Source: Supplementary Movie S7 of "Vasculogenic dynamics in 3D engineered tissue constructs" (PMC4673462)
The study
The authors seed human umbilical vein endothelial cells (HUVECs) together with human dermal fibroblasts, in fibrin gel, on macroporous PLLA/PLGA scaffolds, and follow the endothelial cells by live confocal imaging and image analysis.

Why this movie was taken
It appears to belong to the test of the VEGFR2 tyrosine kinase inhibitor SU5416 (20 µM in the medium) on young constructs. Red and green are most likely RFP- and GFP-expressing HUVECs, two labels for the same cell type; fibroblasts would then be present but unlabelled. Two constructs are shown side by side. The words "Inhibitor added" appear on the left panel during the movie; the right panel is presumably the untreated control. Frames are z-projections of confocal stacks, taken at 1 per hour. The matching figure covers days 3 to 7 after seeding, with inhibitor at day 5 (the text says four-day-old constructs). Acquisition was paused for medium changes and stacks redefined, so the view may jump. No clock or scale bar is visible in the frames supplied.

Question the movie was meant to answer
How does the arrangement of endothelial cells change over time in each construct, and does it differ after the inhibitor is added?

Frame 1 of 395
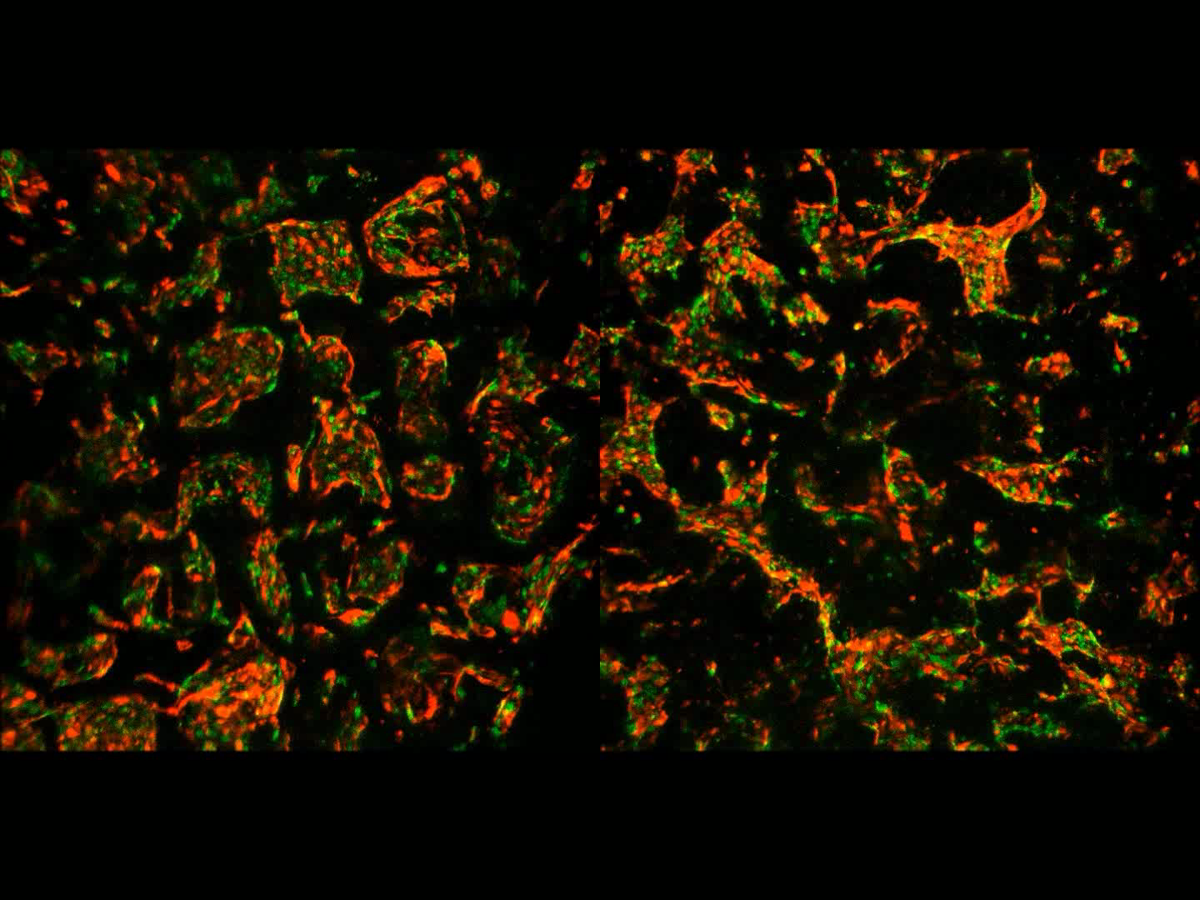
The endothelial cells are at an early stage of vasculogenesis, gathered into multicellular clusters but not yet joined into a continuous vessel network. HUVECs, probably carrying either RFP or GFP, share fibrin-filled scaffold pores with unlabelled fibroblasts, so the dark regions may hold polymer, matrix or fibroblasts. In similar co-cultures, endothelial cells elongate, migrate, adhere into cords and later form lumens, while fibroblasts supply VEGF, matrix and mural support. VEGF acting through VEGFR2 promotes endothelial survival, migration and sprouting. SU5416 blocks that receptor's kinase activity, so the experiment asks whether assembly and maintenance of the network need this signal.

In the construct to be treated, endothelial cells fill or line rounded, roughly pore-sized islands, with many compact cells inside and elongated ones along the rims, probably following the pore walls. Few strands bridge the islands. The presumed control already has longer multicellular strands and a broad branched sheet, alongside isolated cells and small clusters. The two constructs therefore differ before treatment, and each must be judged against its own start. Both labels intermingle within single clusters, so these are mixed assemblies rather than clones. A projection cannot show whether any strand has a lumen.

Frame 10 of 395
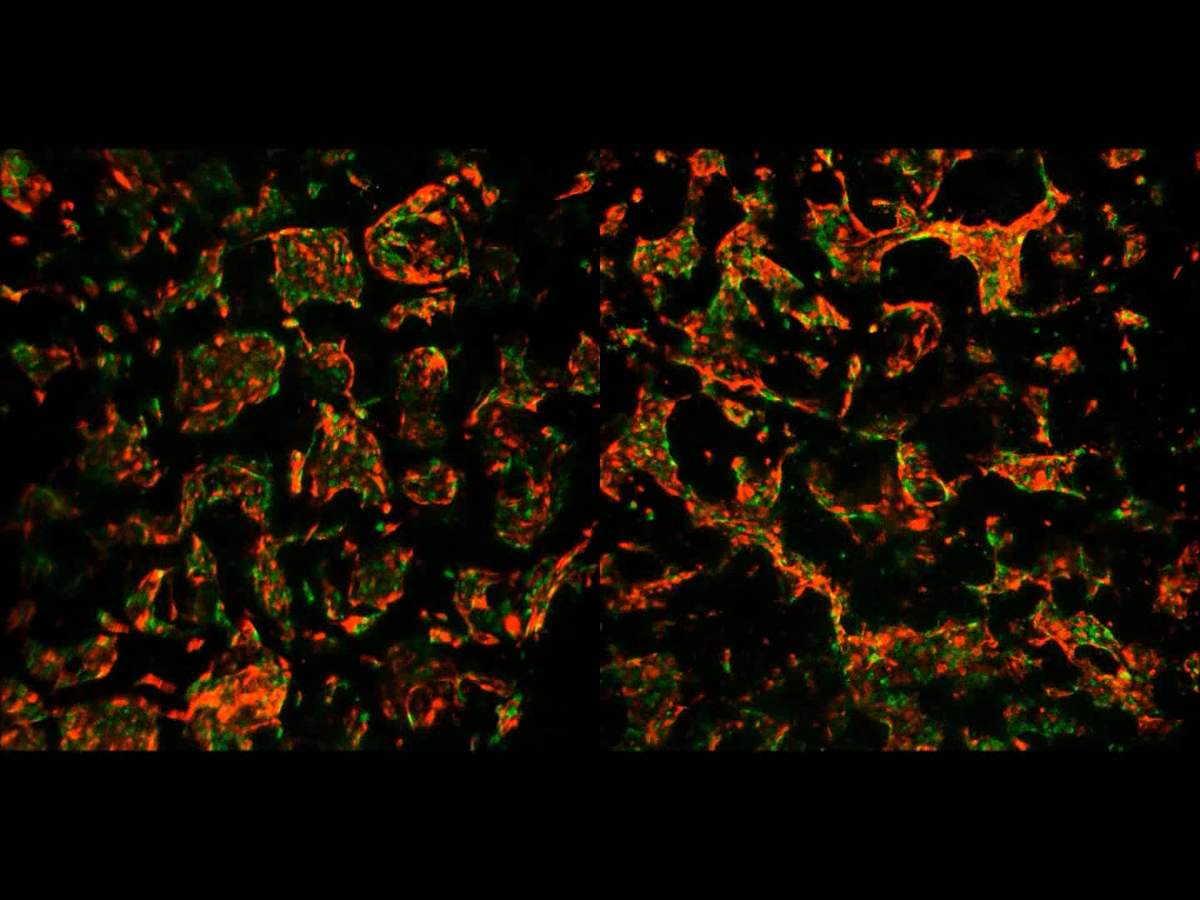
In the presumed control, endothelial cells are joining separate clusters into a network. Near the construct's centre, a multicellular strand extends a tapered tip across a gap and appears to reach the cells above a neighbouring cluster, though overlap at different depths could mimic contact. Within that cluster, elongated cells now curve around a dark space, and another opening has become clear in a branched cluster nearer the far edge. These could be early lumens, but also gaps left as cells pull together into cords. Part of the displacement here is a whole-view shift, so only changes relative to neighbours count.

In the construct awaiting inhibitor, the islands keep their shapes and positions and gain no clear bridge. Their cells look somewhat more elongated and closely packed, probably from spreading and adhesion within each pore. No drug has been marked, so this difference predates treatment. Each confocal image is held for four or five video frames, so only two new time points fall in this interval, about two hours at the stated hourly rate. A tip that crosses its gap that fast is more likely one protruding cell than a whole cord growing.

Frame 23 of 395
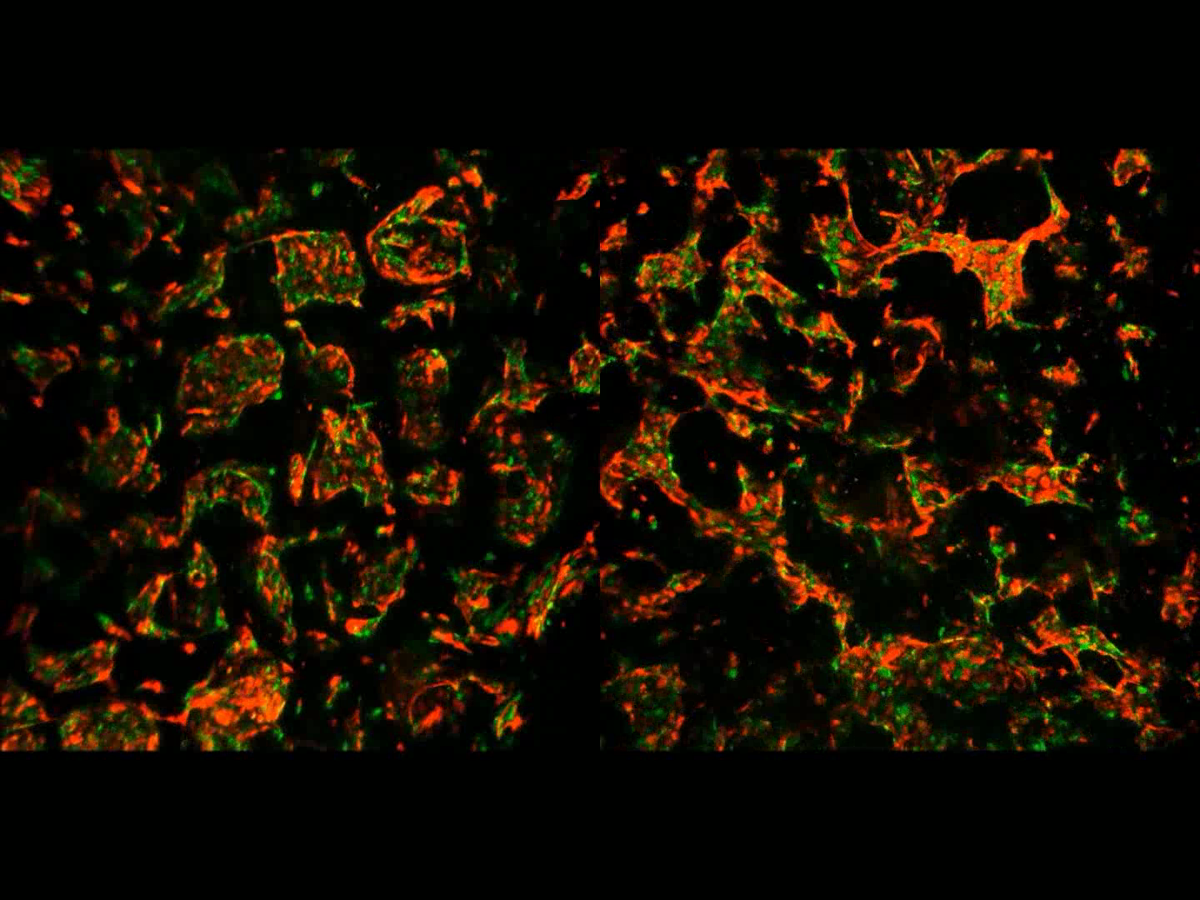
In the presumed control, the endothelial cells are remodelling their network, making one link as they lose another. The central cluster and the far-edge group each extend a process across the gap between them; the tips meet about frame 14 and form a continuous thin bridge by 19, as expected when protruding cells touch and adhere. Meanwhile the central strand that seemed to join its neighbour at frame 10 now has a broken, fainter far end, so that contact was either transient or only overlap in projection. The opening within the central cluster narrows, which weakens the early-lumen reading. The large branched sheet persists with smooth, concave borders, as expected of cells pulling on one another through junctions and matrix. The faint arch of cells above the cluster fades gradually, through either retraction or movement out of the imaged depth.

In the construct awaiting inhibitor, the islands stay in place. The round, rimmed one becomes more angular and compact, and a lower group outlines a triangular gap more sharply, probably through local contraction. No drug is marked yet, so this turnover belongs to the untreated baseline.

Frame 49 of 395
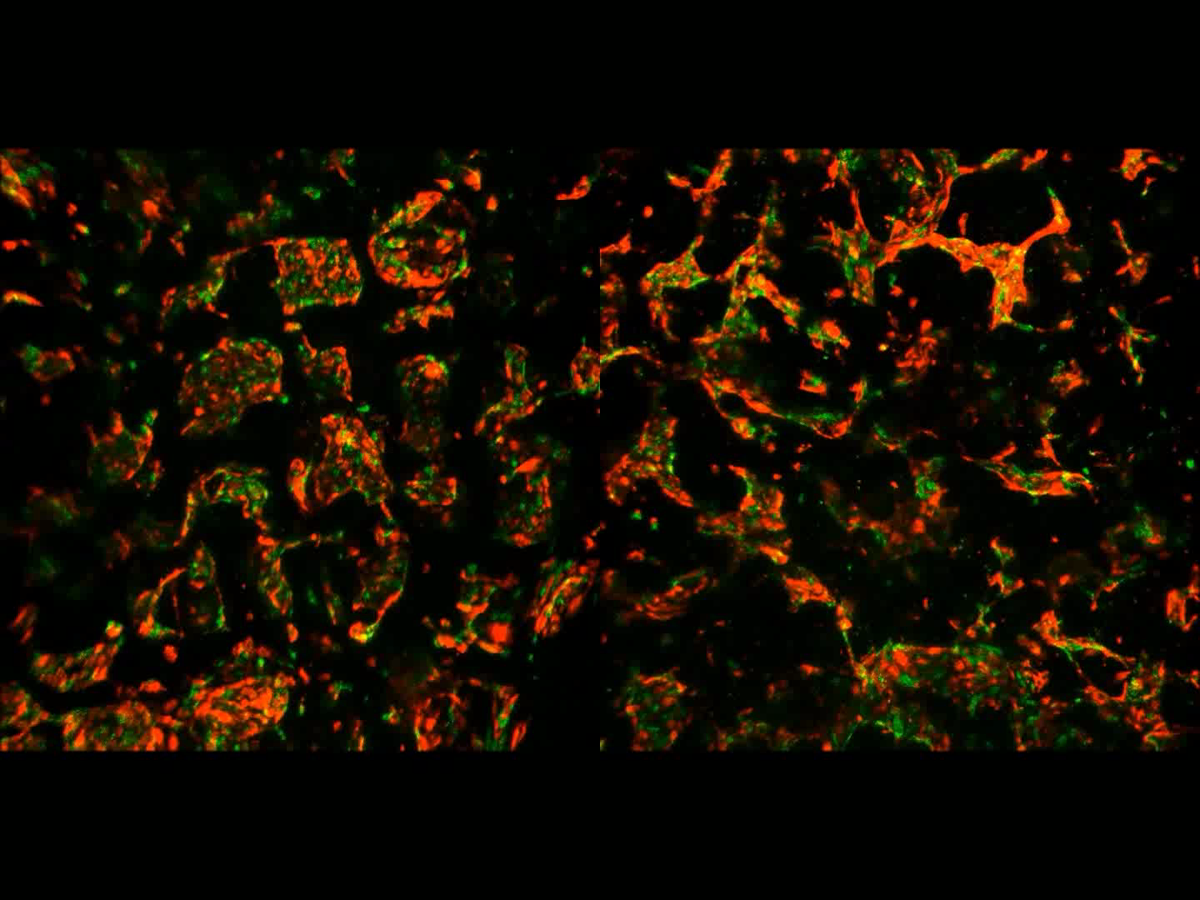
In the presumed control, the endothelial cells are condensing into slimmer cords, and even the longest cord is starting to fail. That diagonal cord, which linked the side cluster to the lower sheet, opens a gap along its middle between about frames 31 and 49 and thins to a thread where it meets the sheet. The newly made bridge from the central cluster to the far-edge cells parts early, by frame 27, after only a few hours. The freed far-edge group then draws into a pointed spindle, as a strand under tension might. The branched sheet keeps its connections but its arms narrow, and a central strand links into a smooth, curved cord. A curled cluster below the sheet gradually loses its opening and becomes a compact clump, so that gap did not mature into a stable lumen. Movement out of the imaged depth could contribute.

In the construct awaiting inhibitor, the islands hold position, but the strand beside the square island thickens and a lower group sharpens into a curved cord reaching toward the island above. The rimmed island is rounded again, so the angularity I noted was not lasting. No drug is marked; link loss here cannot be attributed to VEGFR2 blockade.

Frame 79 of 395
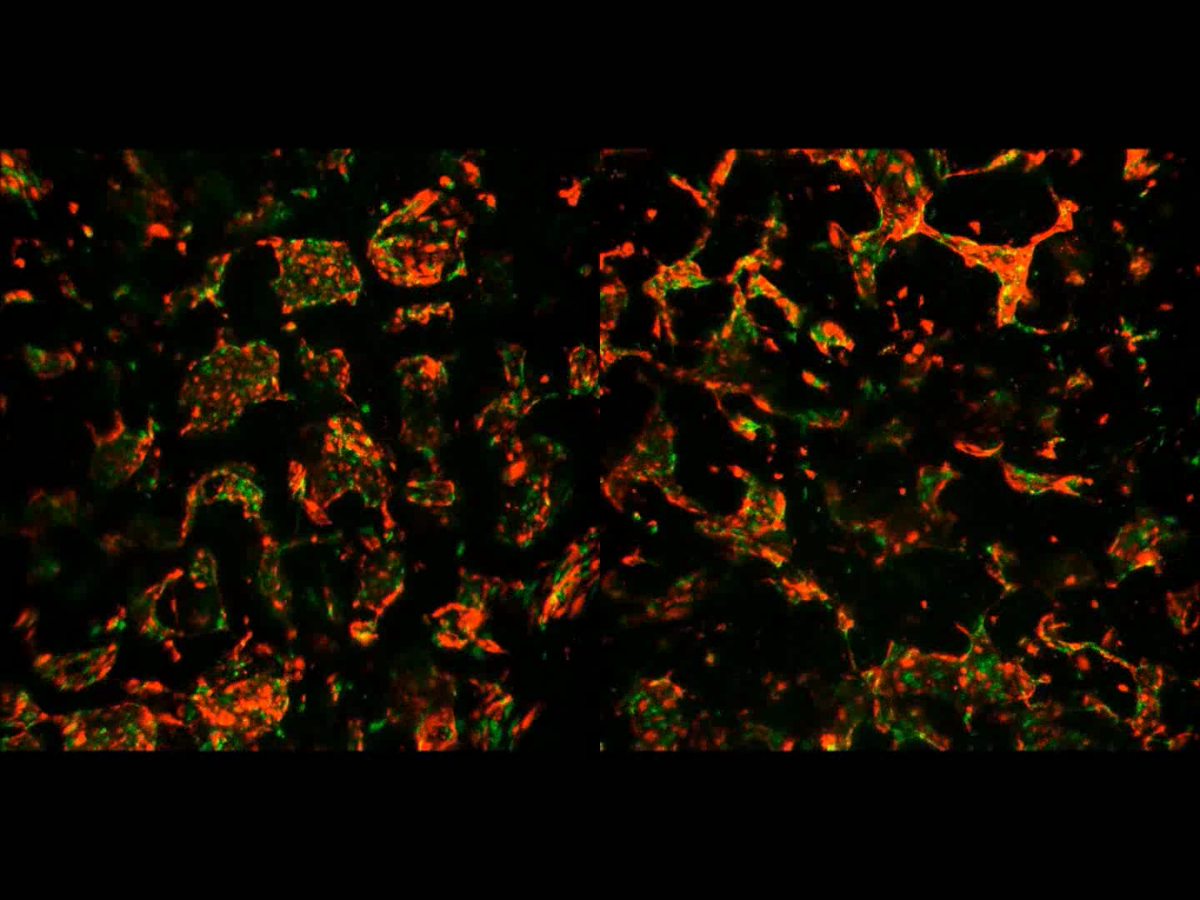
In the presumed control, the endothelial cells continue to concentrate into the strongest cords while peripheral ones come apart. In the branched sheet, separate strands draw together into one broad funnel, and the arm from it to the triangular node narrows while staying attached, as expected if cells pull along shared junctions. Below the sheet, a loose cluster separates into single, mostly rounded cells, and the smooth curved cord loses its upturned end and then shortens. The broken diagonal cord now holds the lower sheet only by a fine, fading thread. The far-edge spindle's thin tip draws away into a smooth crescent, tied to the body by no more than a faint thread, so tension probably exceeds adhesion at both places. Movement out of the imaged depth could explain some of the fading.

In the construct awaiting inhibitor, the islands stay in place, but the strand beside the square island thins until its middle is barely visible, and the curved cord's upward reach fades. The rimmed island fills with elongated cells, arguing against a stable central lumen. No drug is marked yet, so this weakening of bridges again precedes VEGFR2 blockade.

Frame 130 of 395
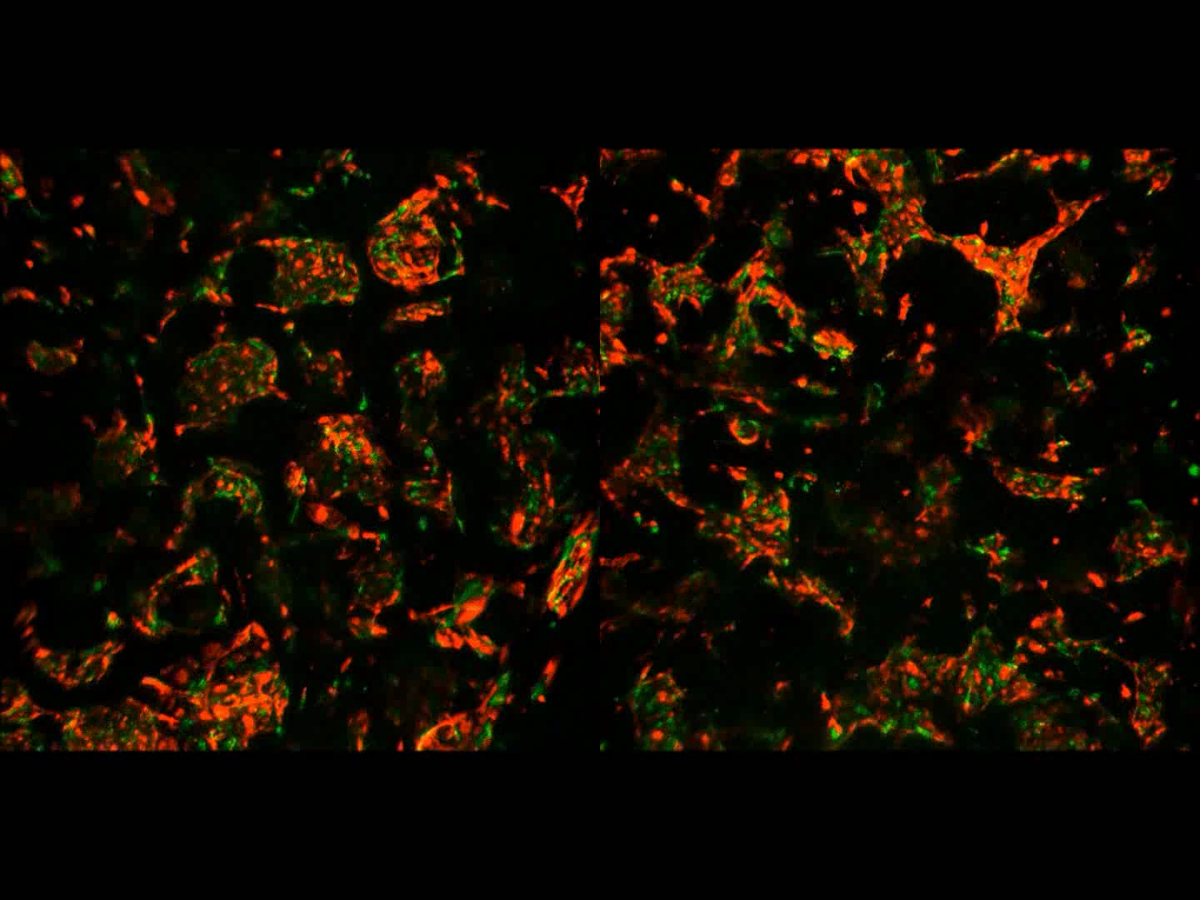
Endothelial cells keep moving within their pores while the links between clusters stay unreliable. In the construct awaiting inhibitor, one brightly labelled cell, or tight pair, travels steadily down the crescent-shaped island and elongates as it reaches the lower end, probably crawling along neighbours or the pore wall over about twelve hours. A lower group extends a tapered process sideways, and cells in the neighbouring spindle-shaped bundle align more tightly. In the large central island, cells remain crowded at the top while the lower rim breaks into separate cells. The strand beside the square island, almost lost at frame 79, is continuous again, so it is a weak but lasting link.

In the presumed control, the longest cord finally lets go: its last thread to the lower sheet is gone by about frame 96, and the freed piece shortens and bends. The triangular node keeps its main connection, but its outer arm tapers and the adjoining sheet becomes patchier. The far-edge crescent contracts into a compact clump and then a looser group, as unanchored cells under their own tension might. A small ring appears near the centre, too small and isolated to call a lumen. No inhibitor is marked, so this fragmentation is still baseline.

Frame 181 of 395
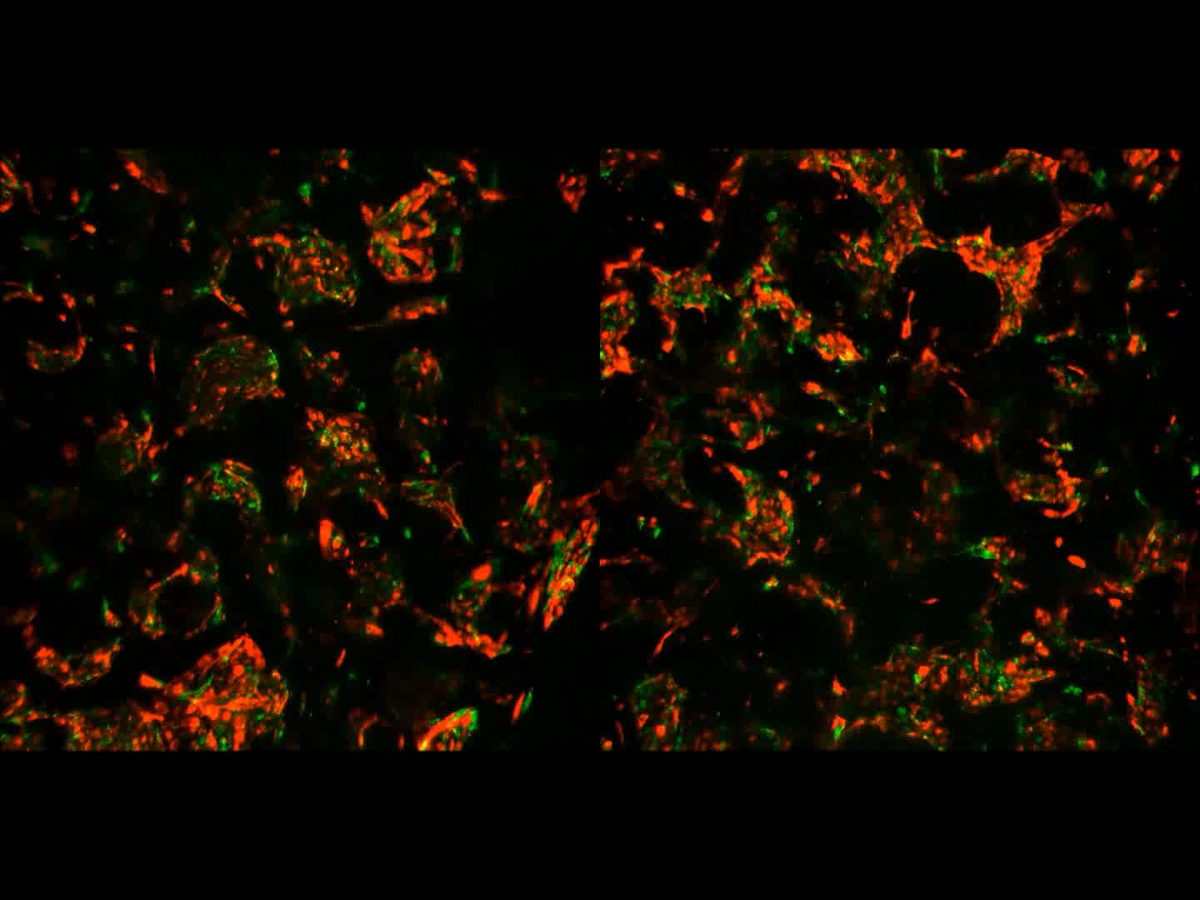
In both constructs, endothelial cells are contracting into compact local groups while thinner extensions come and go. In the construct awaiting inhibitor, the lower group's sideways process stretches to a fine thread around mid-interval and then loses its middle, leaving its former end behind, while a bright cell moves to the group's upper end. The reach I noted at frame 130 was therefore probably exploratory. A small wedge-shaped group nearby aligns its cells into a tapered, downward-pointing tip, and the strand beneath the rimmed island also extends a fine tail, but neither visibly joins another island. The rimmed island's cells look thicker and more elongated, again without a clear lumen.

In the presumed control, the triangular node keeps its main link and a continuous curved border around the large gap, as expected of cells sharing tension through junctions. The central cluster narrows into a dense column, while the small ring disappears and the lower link toward the far edge fragments, through retraction or movement out of depth. Yet beneath the large gap a short, thin strand appears late in the interval, and an isolated cell beside it elongates into a rod, so protrusion has not stopped. No inhibitor is marked yet, so this mixture remains baseline.

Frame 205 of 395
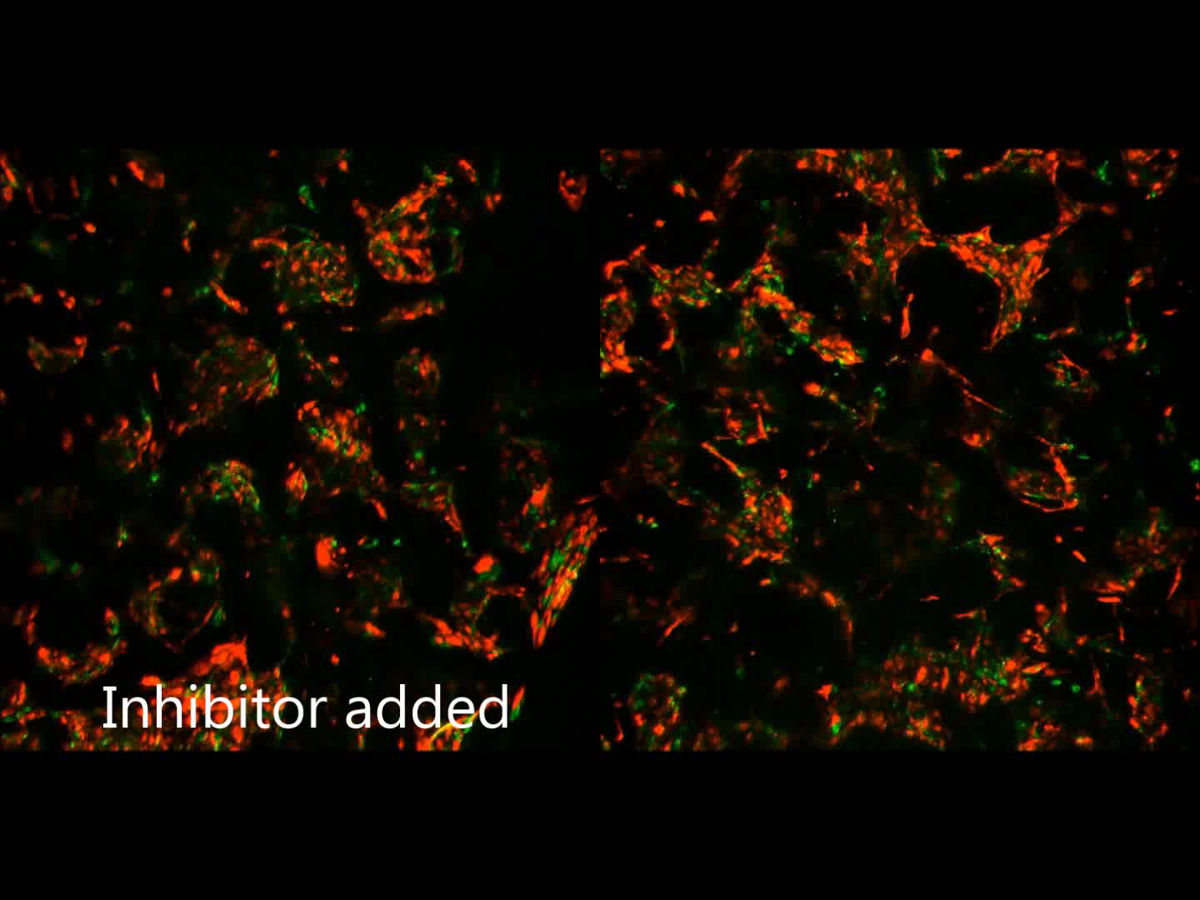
The endothelial cells in the construct to be treated mostly hold their islands as the inhibitor label appears at frame 197, and nothing yet marks a drug response. The strand beneath the rimmed island loses the middle of its fine tail, but the gap opens before the label and so is baseline turnover. A bright elongated cell or tight pair near the centre becomes rounder just after the label. That would fit reduced spreading, yet similar rounding and withdrawal occurred earlier, and no pause or change of view accompanies the label, so the moment the drug reached the cells is uncertain. SU5416 should stop VEGFR2 kinase signalling quickly, but loss of cords or cells would probably take longer to show. The large lower cluster had already begun narrowing.

In the presumed control, cells still extend and align. The central cluster sends a longer tapered process outward, starting before the label, and the short strand below the large gap lengthens into a thin diagonal toward the curved far-edge group, though contact is unproven. Meanwhile the triangular node slims and its outer arm fades, so building and pruning continue together.

